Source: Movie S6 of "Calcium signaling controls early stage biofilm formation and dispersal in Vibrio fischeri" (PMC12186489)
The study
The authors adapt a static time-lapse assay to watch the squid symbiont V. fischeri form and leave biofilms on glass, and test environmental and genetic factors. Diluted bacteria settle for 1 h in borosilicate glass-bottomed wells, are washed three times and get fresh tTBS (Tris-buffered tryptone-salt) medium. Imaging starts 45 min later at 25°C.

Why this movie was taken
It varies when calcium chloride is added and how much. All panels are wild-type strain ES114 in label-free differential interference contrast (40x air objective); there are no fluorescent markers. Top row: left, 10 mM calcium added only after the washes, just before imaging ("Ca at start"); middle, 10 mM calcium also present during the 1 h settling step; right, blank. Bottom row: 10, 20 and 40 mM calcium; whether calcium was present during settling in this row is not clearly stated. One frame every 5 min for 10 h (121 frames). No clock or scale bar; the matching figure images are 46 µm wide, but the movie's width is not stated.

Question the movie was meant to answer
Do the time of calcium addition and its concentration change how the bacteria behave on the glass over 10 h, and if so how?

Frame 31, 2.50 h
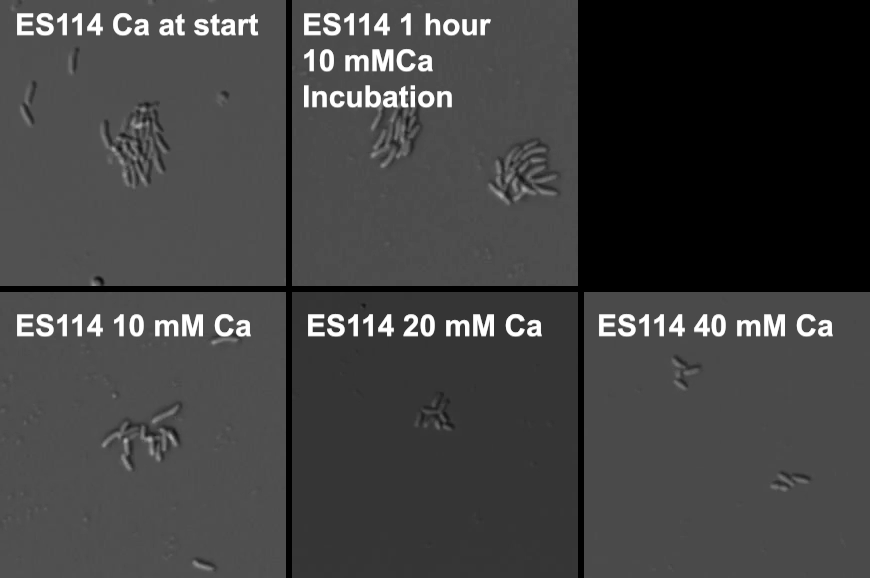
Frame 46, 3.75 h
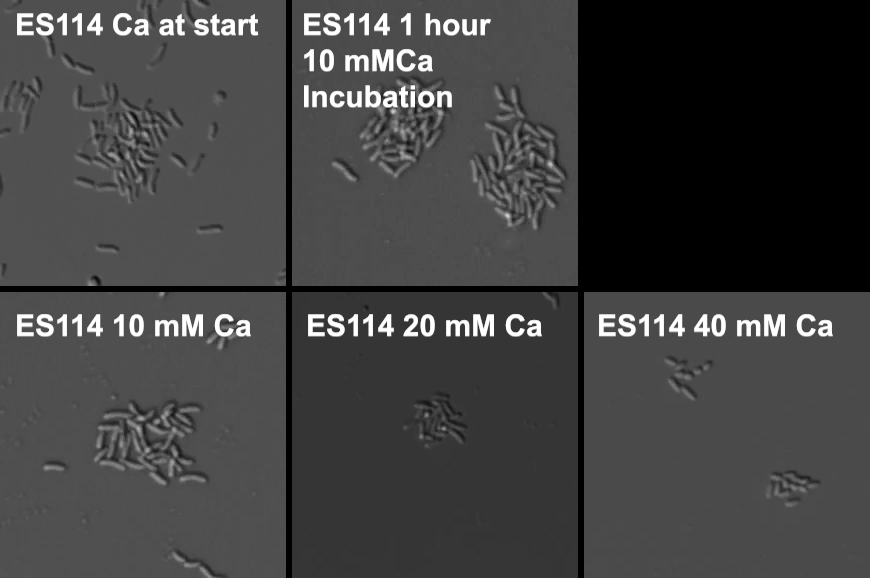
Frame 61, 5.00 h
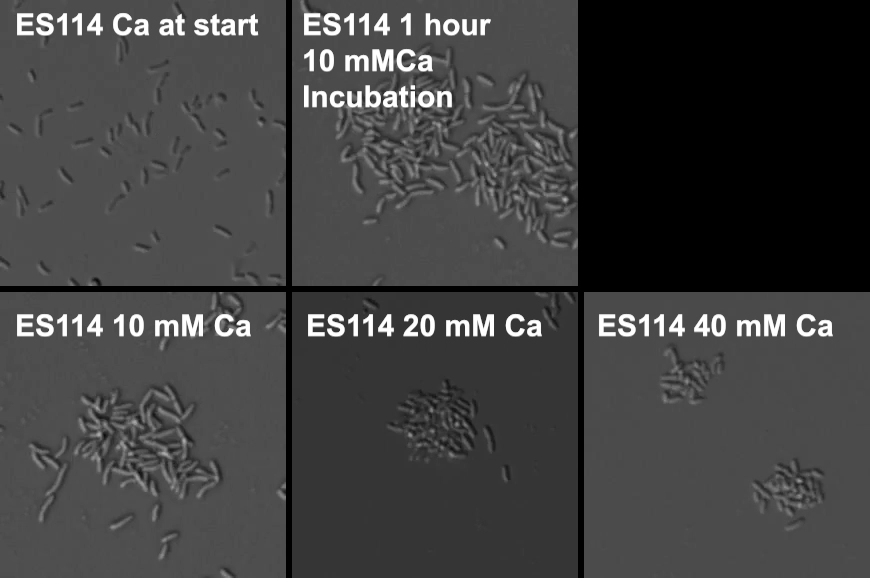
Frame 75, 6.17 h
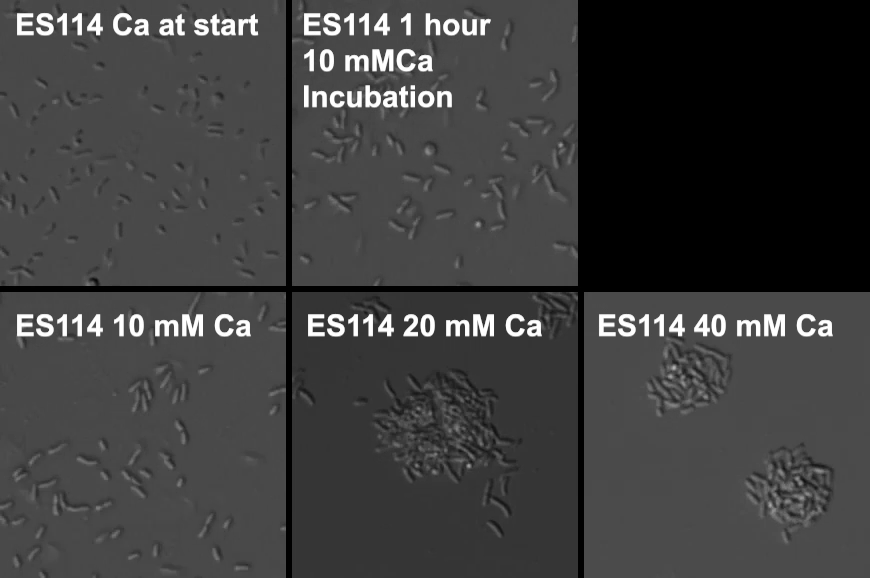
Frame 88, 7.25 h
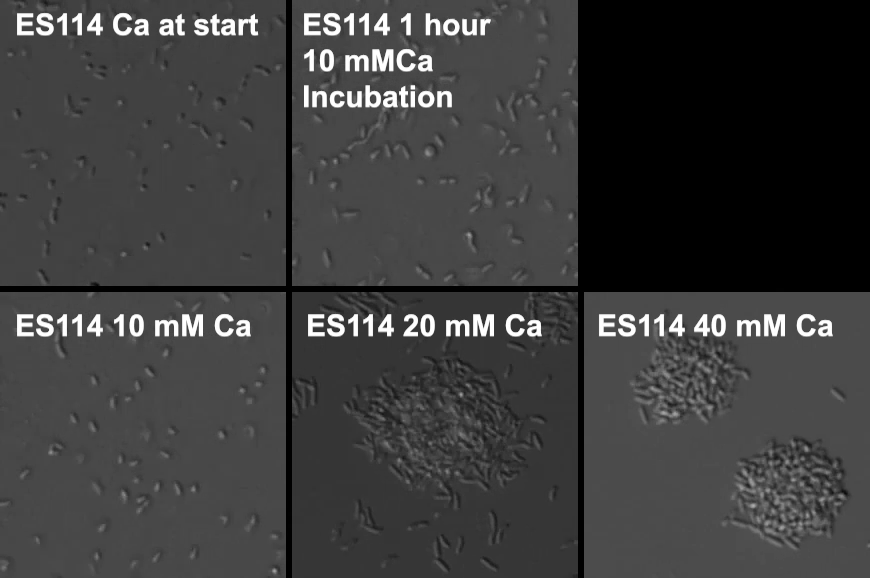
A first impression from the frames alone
Separate clones of unequal size release within the same 5 min. Seen: the large start-calcium clone and its much smaller neighbour are both intact at 4.50 h and gone one frame later. The two clones settled in calcium go together at 5.17-5.25 h. Inference: if each clone timed release by its own size or age, a small late-founded group should not leave with a large one. A well-wide threshold (oxygen, nutrient, pH) or a rapidly spreading signal, such as a factor from the first cells to leave, fits better. The sharpness is unusual because division within each clone is not synchronous. A companion legend says autoinducers are not needed, so the cue is unidentified.

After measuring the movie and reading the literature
Neighbouring bacterial colonies detach at the same time
At 10 mM calcium, neighbouring groups of the squid bacterium in one field of view let go of the glass at nearly the same time (12 of 12 neighbour pairs within one 5-min frame), a coordinated event the paper already reports; what sets the moment is not shown.

When Vibrio fischeri ES114 grows on glass with 10 mM calcium, neighbouring colonies let go together. In the well given calcium at the start, a large clone and a small neighbour each lose 51% of their cell area between frames 55 and 56. The neighbour is younger: that glass is empty until one rod appears at frame 23, 1.83 h into the film. Its true size is unknown, because the image edge cuts it. The two clones settled in calcium drop together at frames 63 to 64, but they are of similar size and tell little about a size timer. In the three 10 mM wells of this movie a quarter to a half of the area remains, so 'gone' is too strong.

Across eight 10 mM fields in five movies, 12 of 12 neighbour pairs reach half-loss within one frame of each other, while fields differ by several frames. Seven fields are ES114 and one is the lapG mutant. Other measures are less tidy: by 20% loss several pairs are one frame apart, and in Movie S4 release takes about 30 min with the largest drops five frames apart. At 20 mM a small group leaves about 17 min before the large one, and only 1 of 3 pairs is together. Only one pair has a traced age difference, nine pairs differ in visible size but all have an edge-cut member, and some clones touch.

A timer set by each colony's own size or age is therefore unlikely at 10 mM, not excluded. The cause is untested. Neighbours share the medium, but also the same wash and calcium exposure, so an inherited clock would look the same as a signal; the first reader left this out. 'Well-wide' cannot be tested in the movies, which show one field per well. Bulk starvation or oxygen loss is the weaker form: planktonic numbers are described as low at dispersal, and cell cover is highest at 10 h. A secreted non-autoinducer factor remains possible, as the authors say.

The source paper already holds the main result. It calls the event rapid and coordinated and plots 15-25 biofilms of varied size collapsing in one or two points (Fig 6B), though some replicates fall over several points (Figs S1, 4B and S5). What the movies add is a direct look at unequal neighbours, including one late founder. Staggered calcium addition, and spent medium from a just-released well put on young colonies, would separate clock from cue.

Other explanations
1. Secreted or depleted diffusible cue other than the three known autoinducers (about 38%). For: the autoinducer-null strain still disperses (Fig 4); authors leave other secreted molecules open. Against: no direct test; no front resolved.

2. Clock from shared history, no signal (about 33%). For: common wash and calcium step; calcium one hour earlier goes with release about 40 min later here. Against: ES114 timing varies by day, under 5 to about 6 h, though inoculum state could do that.

3. Bulk exhaustion of oxygen or nutrient (about 14%). For: starvation disperses other bacteria. Against: cell cover is highest at 10 h in all three 10 mM wells, and the authors say planktonic numbers are low at dispersal. Oxygen was not measured.

4. Size or age timer in each clone (about 8%). Against: start-calcium pair (one traced case) and 9 pairs of unequal visible area. For: 20 mM small group going early; edge-cut clones of unknown true size; touching clones could pull each other off.

5. Mechanical or imaging disturbance (about 7%). For: sharpness; the small brightness step at release in two wells. Against: no image jump, adjacent cells stay, and dated replicates are ordered by calcium history and dose.

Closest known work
PMC12186489 (opened, source) is nearest: same event, strain and movies; coordination reported and plotted. Left as new: only the neighbour-by-neighbour timing and one traced late-founded clone.
PMC6872173 (opened at passages): Vibrio cholerae in a static assay disperses when autoinducers accumulate; shared-density cue, but quorum-sensing dependent and summed over the field.
PMC5741744 (opened, only the abstract passage returned): Pseudomonas putida starvation release through c-di-GMP loss and LapG; LapG is largely dispensable here.
PMC2677461, PMC3419228 (search result only): starvation dispersal in P. aeruginosa.
PMC12369385 (search result only): V. fischeri LitR activates a c-di-GMP phosphodiesterase; a lead, untested.

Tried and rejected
Whole-panel area: used only to find drop frames, since free cells refill the panel. First clone measure: label brightness contaminated nearby regions and showed the 10 mM top-right group losing only 12%; repeated with labels masked. Bystander area in the start well: too noisy to time. A one-frame lag of the S8 lower-right clone seen by eye is not present at half-loss (60.6), though its first step is smaller (30% against 43%). Stage jump or dust movement: none found. Dips at frame 111 -> 112 in several unrelated panels: cause not examined; not at a release frame. Spreading front: not testable at 5 min.

